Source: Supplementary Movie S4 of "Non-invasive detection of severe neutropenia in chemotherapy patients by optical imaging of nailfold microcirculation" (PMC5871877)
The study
The authors film finger nailfold capillaries of chemotherapy patients through the skin, at baseline (before chemotherapy) and during severe neutropenia (very few neutrophils). Three blinded raters mark "events": bright gaps moving along the dark red-cell stream, used as proxies for white blood cells.

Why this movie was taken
It shows one capillary of Patient 06 at baseline for a full minute. No label is added; light is deep blue (420 nm), which haemoglobin absorbs, so red cells look dark. Recorded at 60 frames per second, motion-compensated. Left: the capillary, with red outlines that probably mark the analysed segment. Right: space-time map (vertical, position along the capillary; horizontal, time). Bottom: apparently the same map for the whole minute. The red vertical line appears to show current time. Crosses and ticks are rater marks; in a paper figure blue, green and yellow are raters 1, 2 and 3, presumably also here. The meaning of the dashed lines is not stated. No scale bar.

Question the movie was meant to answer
How does blood flow through this capillary, how often do bright gaps pass, and how do the raters' marks compare?

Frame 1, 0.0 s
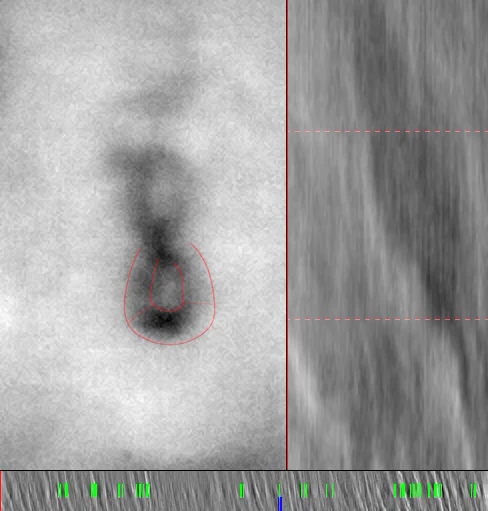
The system is a nailfold capillary, a hairpin of endothelium in which an arterial limb brings blood to the apex and a venous limb drains it. Haemoglobin absorbs the 420 nm light, so the blood column shows rather than the vessel wall. It is darkest at the apex and at a narrow point above, where the limbs probably overlap and lengthen the light path through red cells.

In such narrow vessels red cells deform easily, whereas white cells are larger and stiffer. A white cell can nearly fill the lumen and hold back red cells behind it, leaving a haemoglobin-poor stretch that travels as a bright gap. Plasma gaps between red-cell trains can look similar, so each event is only a proxy. This baseline recording asks how often gaps pass before chemotherapy lowers the neutrophil count.

The capillary is perfused: dark and bright bands slant the same way through the map, so packed and sparse stretches of blood move in one direction. Their curvature suggests that apparent speed varies along the loop or over time. Across the minute, slanted streaks recur without an obvious long arrest. Marks presumably from rater 2 are numerous and clustered, while rater 1 apparently marked one brief episode near mid-recording, close to a rater 2 mark.

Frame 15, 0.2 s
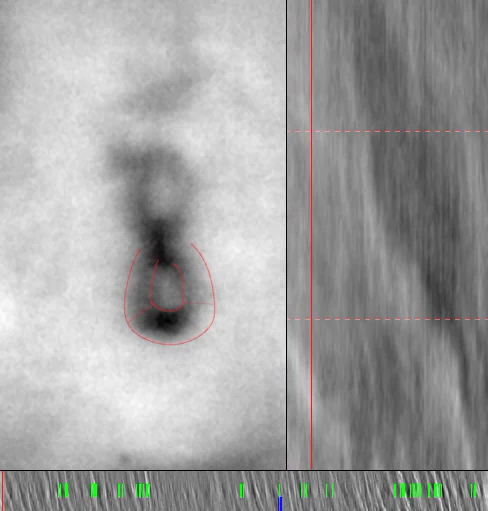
Blood keeps advancing through the loop without a pause, carrying a short haemoglobin-poor stretch along the downstream part of the analysed segment. On the map this stretch is the pale streak below the lower dashed line. It advances by roughly a tenth of the segment in 0.2 s, a pace at which blood would need on the order of a second or two to cross the whole segment.

If the dashed lines match the two bars across the outlined loop, which is a guess, the stretch has already rounded the apex. The apex staying dark would fit that. No rater marked this passage, so it may be a plasma gap between red-cell trains, or simply too indistinct to call a white cell; the images alone cannot tell.

The narrow crossing looks darker than at the start, perhaps because more red cells fill it. The first frame is noticeably noisier, though, so that change is not secure.

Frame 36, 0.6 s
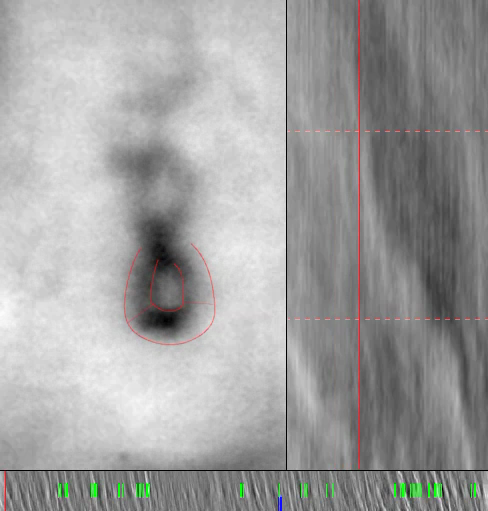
Blood continues through the loop without stalling, and its red-cell content changes along the way. Within the analysed segment both limbs have darkened progressively, so the loop around the apex now holds more haemoglobin. Above the crossing, the limb has paled below a dark patch that now stands out more sharply, so red cells are unevenly spaced there too. Which limb is arterial is still unclear.

On the map, the earlier pale stretch fades toward the downstream end, perhaps as red cells mix into it. A new pale gap lies in the upstream part of the segment, with a broad, dense red-cell band behind it. A slow white cell with red cells queued behind would produce this order, but so would a plasma gap ahead of a red-cell train. No rater marked it. The map ahead shows the gap's trace flattening between the dashed lines, suggesting it will slow there, possibly around the apex.

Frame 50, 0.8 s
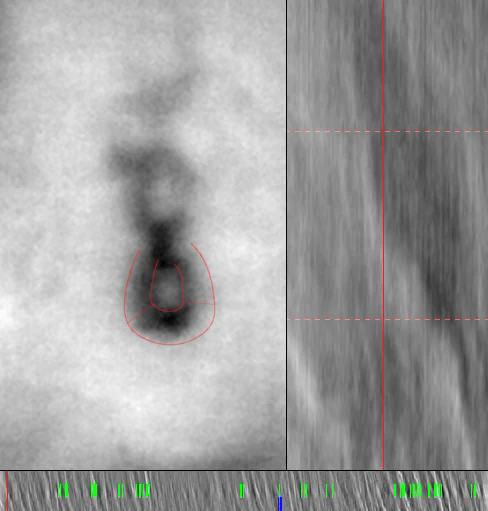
The capillary keeps delivering red cells toward its apex, and the upper part of the loop now hints at which limb supplies them. Above the crossing, the dark patch loses contrast while the limb between it and the crossing fills, until a continuous dark column joins the two. This order suggests red cells moving toward the apex, making this the probable arterial limb. The evidence is only tentative: over so few frames, filling from the crossing end cannot be excluded.

On the map, the pale gap has advanced about a fifth of the segment and now lies between the dashed lines, with the dense red-cell band still close behind. It travels roughly twice as fast as the first pale stretch, so a stiff white cell jamming the lumen looks unlikely so far. Its trace flattens only ahead, so the slowdown is still to come. No rater marked this passage.

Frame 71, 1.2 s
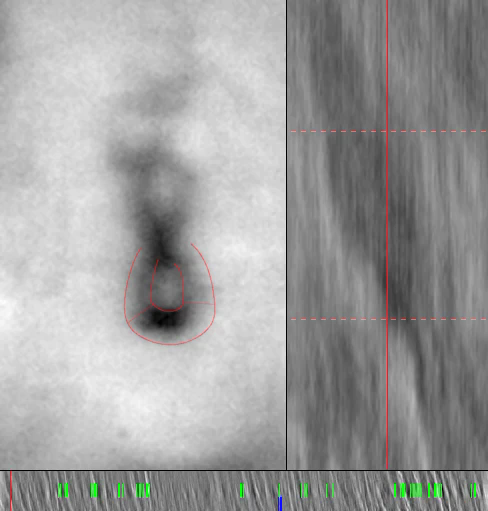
The red-cell stream slows here without stopping, as the map had suggested it would. The rear edge of the pale gap needs the whole 0.4 s to cover about a fifth of the segment, half its earlier speed, and ends at the lower dashed line. The dense red-cell band follows closely, and the apex darkens relative to the limbs beside it, fitting the guess that the dashed lines bound the apex.

A slowly turning white cell with red cells queued behind now seems more plausible than I suggested at 0.8 s, but a wider apical lumen or a passing drop in driving pressure would also slow the gap. The map shows the edge soon speeding up past the line, over a stretch the first pale gap crossed slowly. Position alone therefore cannot set the speed; heartbeat-linked pulsation is one possible cause. No rater marked this passage.

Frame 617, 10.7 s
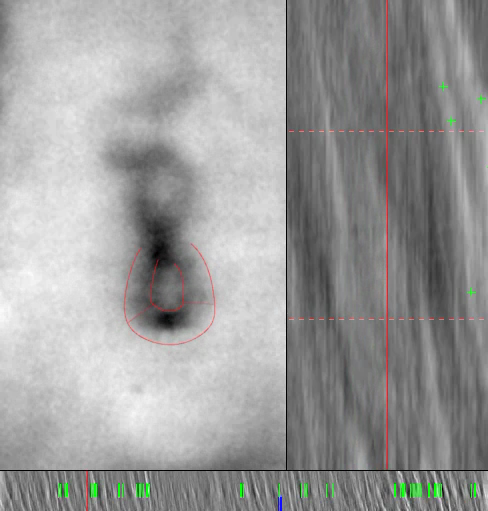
The capillary is still perfused and its blood now moves faster than during the slowdown at 1.2 s. A narrow gap that reached the upper dashed line at about 10.2 s covers a fifth of the segment in 0.15 s, roughly three times faster than the gap at 1.2 s and without its flattening. The apex is therefore not a fixed obstruction. The earlier delay was transient, from a slow cell or a dip in driving pressure.

Two brighter gaps passed in the meantime, at about 7.1 to 7.3 s and 8.0 to 8.3 s, the first with marks presumably from rater 2. Each crossed about half the segment in a quarter second. If they were white cells, they rounded the apex without jamming. The second lost much of its contrast near the end of the apex, perhaps as red cells mixed into it.

Dense red-cell bands alternate with pale gaps about one second apart, near a resting heartbeat, though two repeats cannot establish pulsation.

The next marked blood, now entering, is a pair of closely spaced gaps. Three crosses follow the leading one, so ticks outnumber events.

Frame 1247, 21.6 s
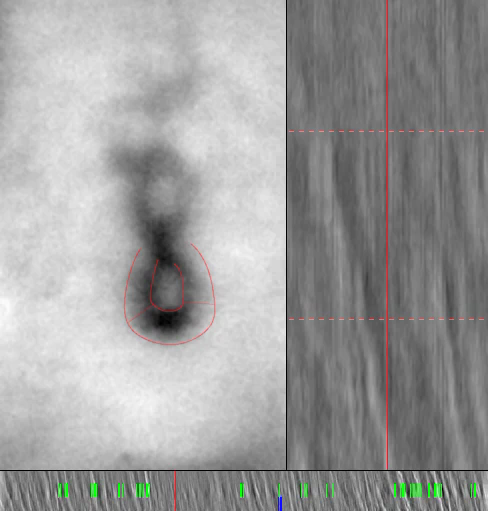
The capillary is still perfused, but it now carries a more even red-cell column than at 10.7 s. The apex holds clearly more haemoglobin over the last second and the limb beyond it slightly more, while the limb entering the apex is unchanged; the map has lost about half its contrast. The change is therefore mainly the loss of pale gaps around the apex, with a modest rise in local haematocrit possible.

The stretch before this was different. A pair of gaps at about 11.2 to 11.8 s and a very bright gap at about 17.9 to 18.4 s crossed the apex, all with marks presumably from rater 2; fainter marked gaps passed near 14.6 and 17.2 s. The bright one took just under half a second to cover more than half the segment, so it was not held up.

Flow has not slowed much: a faint pale gap, with a denser red-cell band behind, covers a fifth of the segment in under 0.2 s. Another follows about 0.7 s later. Both become distinct only near the upper dashed line. They could sharpen there as cells rearrange, or be masked upstream by the overlapping limbs.

No rater has marked anything since 18.4 s. Fewer white cells may be passing, but a crowded column would also hide their gaps, so the lack of marks does not prove their absence.

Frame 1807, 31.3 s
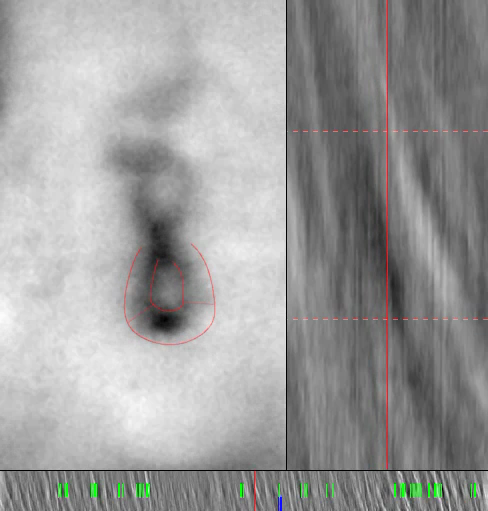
The capillary has returned from an even, crowded column to alternating dense and sparse blood. The limbs beside the apex are paler than at 21.6 s and the map has regained contrast, so the crowding was temporary.

Two pale gaps crossed the lower dashed line around 30.3 to 30.5 s, about 0.2 s apart; a cross presumably from rater 2 seems to lie on the first only. A very dense red-cell band is now passing through, with a brighter gap just reaching the upper line.

The map shows flow slowing next: the dense band, past the lower line, and the gap, still between the lines, flatten at nearly the same time. This favours a dip in driving pressure or vascular tone over an obstruction at the apex, and weakens the slow-cell reading I favoured at 1.2 s. The densest blood also lies ahead of the gap, not queued behind it. No rater marked this gap, although it looks brighter than the marked one, so brightness alone did not decide what counted as an event.

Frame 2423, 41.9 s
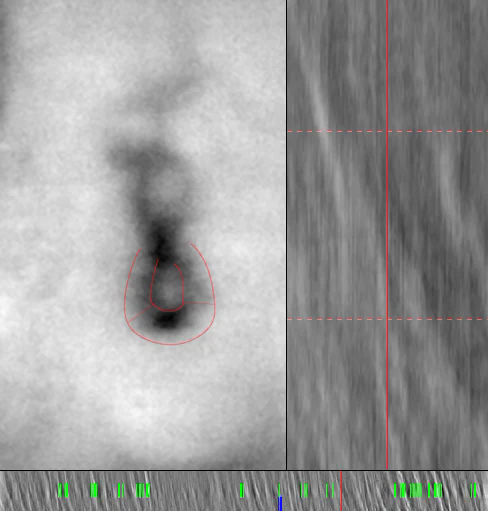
The capillary has stayed perfused and its column has become more even again: the map has lost contrast since 31.3 s. Averaged over the last second, the apex and the limbs beside it hold about the same haemoglobin as before, and only the arterial side darkens briefly. The contrast loss therefore reports better-mixed blood more than a clear rise in haematocrit, unlike 21.6 s, when the apex was plainly denser.

Speed changes much faster. A narrow gap passing the upper dashed line near 40.9 s crosses about a fifth of the segment in under 0.1 s; a gap about 0.4 s later needs nearly 0.2 s, and the dense band behind it is traced slower still. Because successive blood slows over the same stretch, changing driving pressure fits better than fixed narrowing; a heartbeat could do this.

Only the fast gap carries a cross, presumably from rater 2. If it is a white cell, it passed unhindered. A brighter gap near 36.2 s went unmarked.

Rater 1's only marks, at about 34.3 to 34.6 s, climb the limb leading away from the crossing, outside the analysed segment. Rater 2's marks at 34.4 s lie on the opposite limb, heading toward the crossing. Blood cannot be in both at once, so the two raters probably marked different gaps.

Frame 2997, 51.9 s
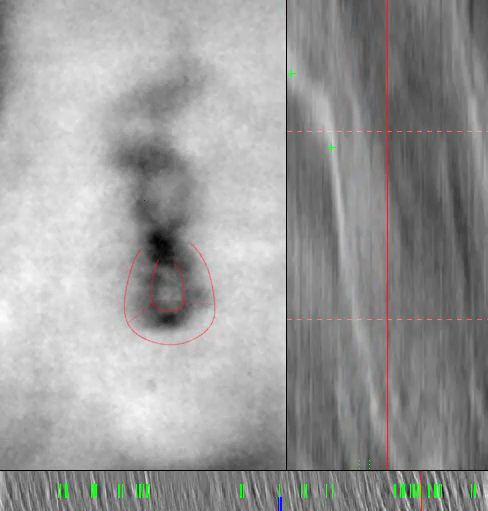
The capillary again carries strongly alternating dense and sparse blood, and its apex has become much paler since about 48 s while the skin around it has not changed. The apex now holds about a third less haemoglobin signal than at 41.9 s, so sparse blood is passing there more often.

The brightest gap so far entered near 49 s, with several crosses presumably from rater 2. It crept along the entry limb for about 0.4 s, then at about 49.45 s abruptly moved several times faster. A fainter gap about a fifth of the segment ahead accelerated at the same moment, which favours a pressure surge over one cell squeezing free. A dense red-cell band followed behind.

A second bright gap repeats this: from 51.0 to 51.35 s it covers about a seventh of the segment, then accelerates at the upper dashed line, crosses to the lower line in about 0.2 s and slows more gradually. The two gaps sped up at different places, so no single tight spot explains both. Only paler blood follows this one, not a dense queue.

At 51.0 s a marker in the vessel sits just above the near-horizontal bar, matching the second cross on this gap. This strongly supports the dashed lines bounding the apex, entered through that limb. Three crosses follow the one gap, so ticks outnumber events. Rater 1 marked nothing here, so baseline counts depend strongly on the rater.

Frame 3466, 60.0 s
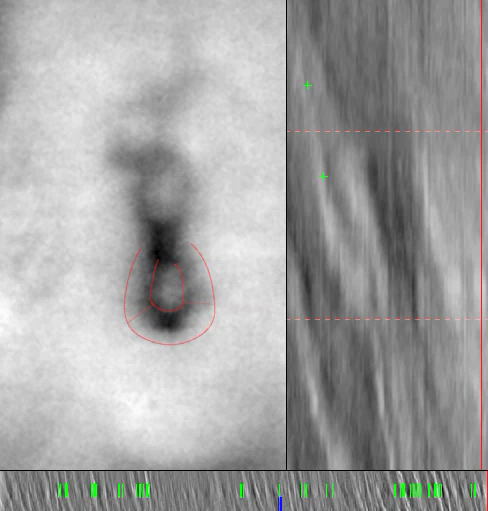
The capillary ends the minute still perfused, and its apex has regained part of the haemoglobin it lacked at 51.9 s. Sparse blood dominated until about 55 s. In that stretch a bright gap, marked five times inside the segment presumably by rater 2, crossed nearly the whole segment between 53.4 and 54.4 s. A very dense red-cell band passed the apex about half a second behind it, the order expected if red cells queue behind a white cell, though a plasma gap ahead of a red-cell train looks the same.

A gap marked twice within the segment passes near 58.4 to 58.6 s, covering about a fifth of the segment in roughly 0.15 s. An unmarked gap follows, then a dense red-cell band that needs about 0.25 s for the same distance, and finally paler blood as the limb beyond the apex lightens. Near 59.4 s the border between the dense band and the paler blood turns almost vertical. That could be a surge, but the map brightens along its whole length at the end of the recording, so it is weak evidence of speed.

Over the minute, pale gaps far outnumber marked episodes, which cluster in time. Rater 1 marked one brief episode and no rater 3 marks are evident, so the baseline white-cell rate remains uncertain.

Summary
A hairpin capillary carries red cells down its arterial limb, around the apex and out through the venous limb. The direction is now firm: changes in darkness appear in the limb above the crossing about 0.45 s before they enter the analysed segment, and in the opposite limb about 1.2 s after. Haemoglobin absorption reveals dense and sparse stretches of the blood column, not individual white cells. Blood keeps moving one way for the whole minute, with no evident long arrest.

Speed varies within a second. A gap crosses about a fifth of the segment in 0.2 s by 0.8 s, then needs 0.4 s by 1.2 s; gaps near 10.2 and 40.9 s take about 0.15 s or less. The apex is therefore not a fixed obstruction, and changing driving pressure fits better. Brightness at the apex and crossing varies most strongly near 0.86 Hz, about 52 per minute, a plausible resting pulse.

Red-cell content drifts more slowly. The apex is darkest near the start and around 20–26 s, and palest at 48–56 s, before partly recovering. Map contrast is lowest at 20–30 s and highest after 48 s. The brightest gaps lie near 8, 11.7, 18, 49.6 and 53.7 s.

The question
The movie answers it partly. Flow is clear: continuous, one-way and unsteady (0.8, 1.2, 10.7 and 51.9 s), although without a scale bar only relative speeds are available. Pale gaps pass one or two per second, depending on how faint a gap is counted, and far outnumber marked episodes.

Marks presumably from rater 2 follow roughly 15 gaps, mainly at 7–18 s and 48–54 s, with none between 18.4 and 29.6 s. They include the five brightest gaps. Several crosses can follow one gap (10.7, 51.9 s). Rater 1 marked one episode near 34.3–34.6 s, on the venous limb beyond the segment, while rater 2's simultaneous marks lie on the arterial limb, so they probably share no event; rater 3 marked nothing. In the study's Movie S3, marks from all three raters largely coincide, so the disagreement is not general. The legend calls this patient's baseline count low, which fits few agreed events, but no white-cell rate can be fixed here. One baseline capillary cannot show an effect of neutropenia.

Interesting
1. Marks are absent when the column is most even (20–29 s). Fewer white cells may arrive then, or packed red cells may hide their gaps. I am fairly sure of the association and unsure of its cause. Filming neighbouring capillaries with calibrated absorbance and a label-free white-cell contrast would separate the two; arteriolar flow recordings could test whether vasomotion drives the drift.

2. Blood at different positions slows or surges nearly together (31.3 and 49.5 s), and two gaps accelerated at different places (49.5 and 51.4 s). With the 0.86 Hz rhythm, this probably reflects cardiac pressure rather than local plugging; my confidence is moderate, because the rhythm was not clearly shared by measured speed and skin brightness. A simultaneous ECG or finger pulse would test it.

3. Gaps differ in persistence and in what follows them. One faded along the loop (0.6 s); those near 49 and 53 s stay bright and precede dense bands, as red cells queued behind a white cell would. Yet the gap at 51.0 s lacked a dense queue. Confidence is low. Persistence and trailing density could be scored against oblique back-illumination images, which resolve individual leukocytes in human oral mucosa (PMC10587353).

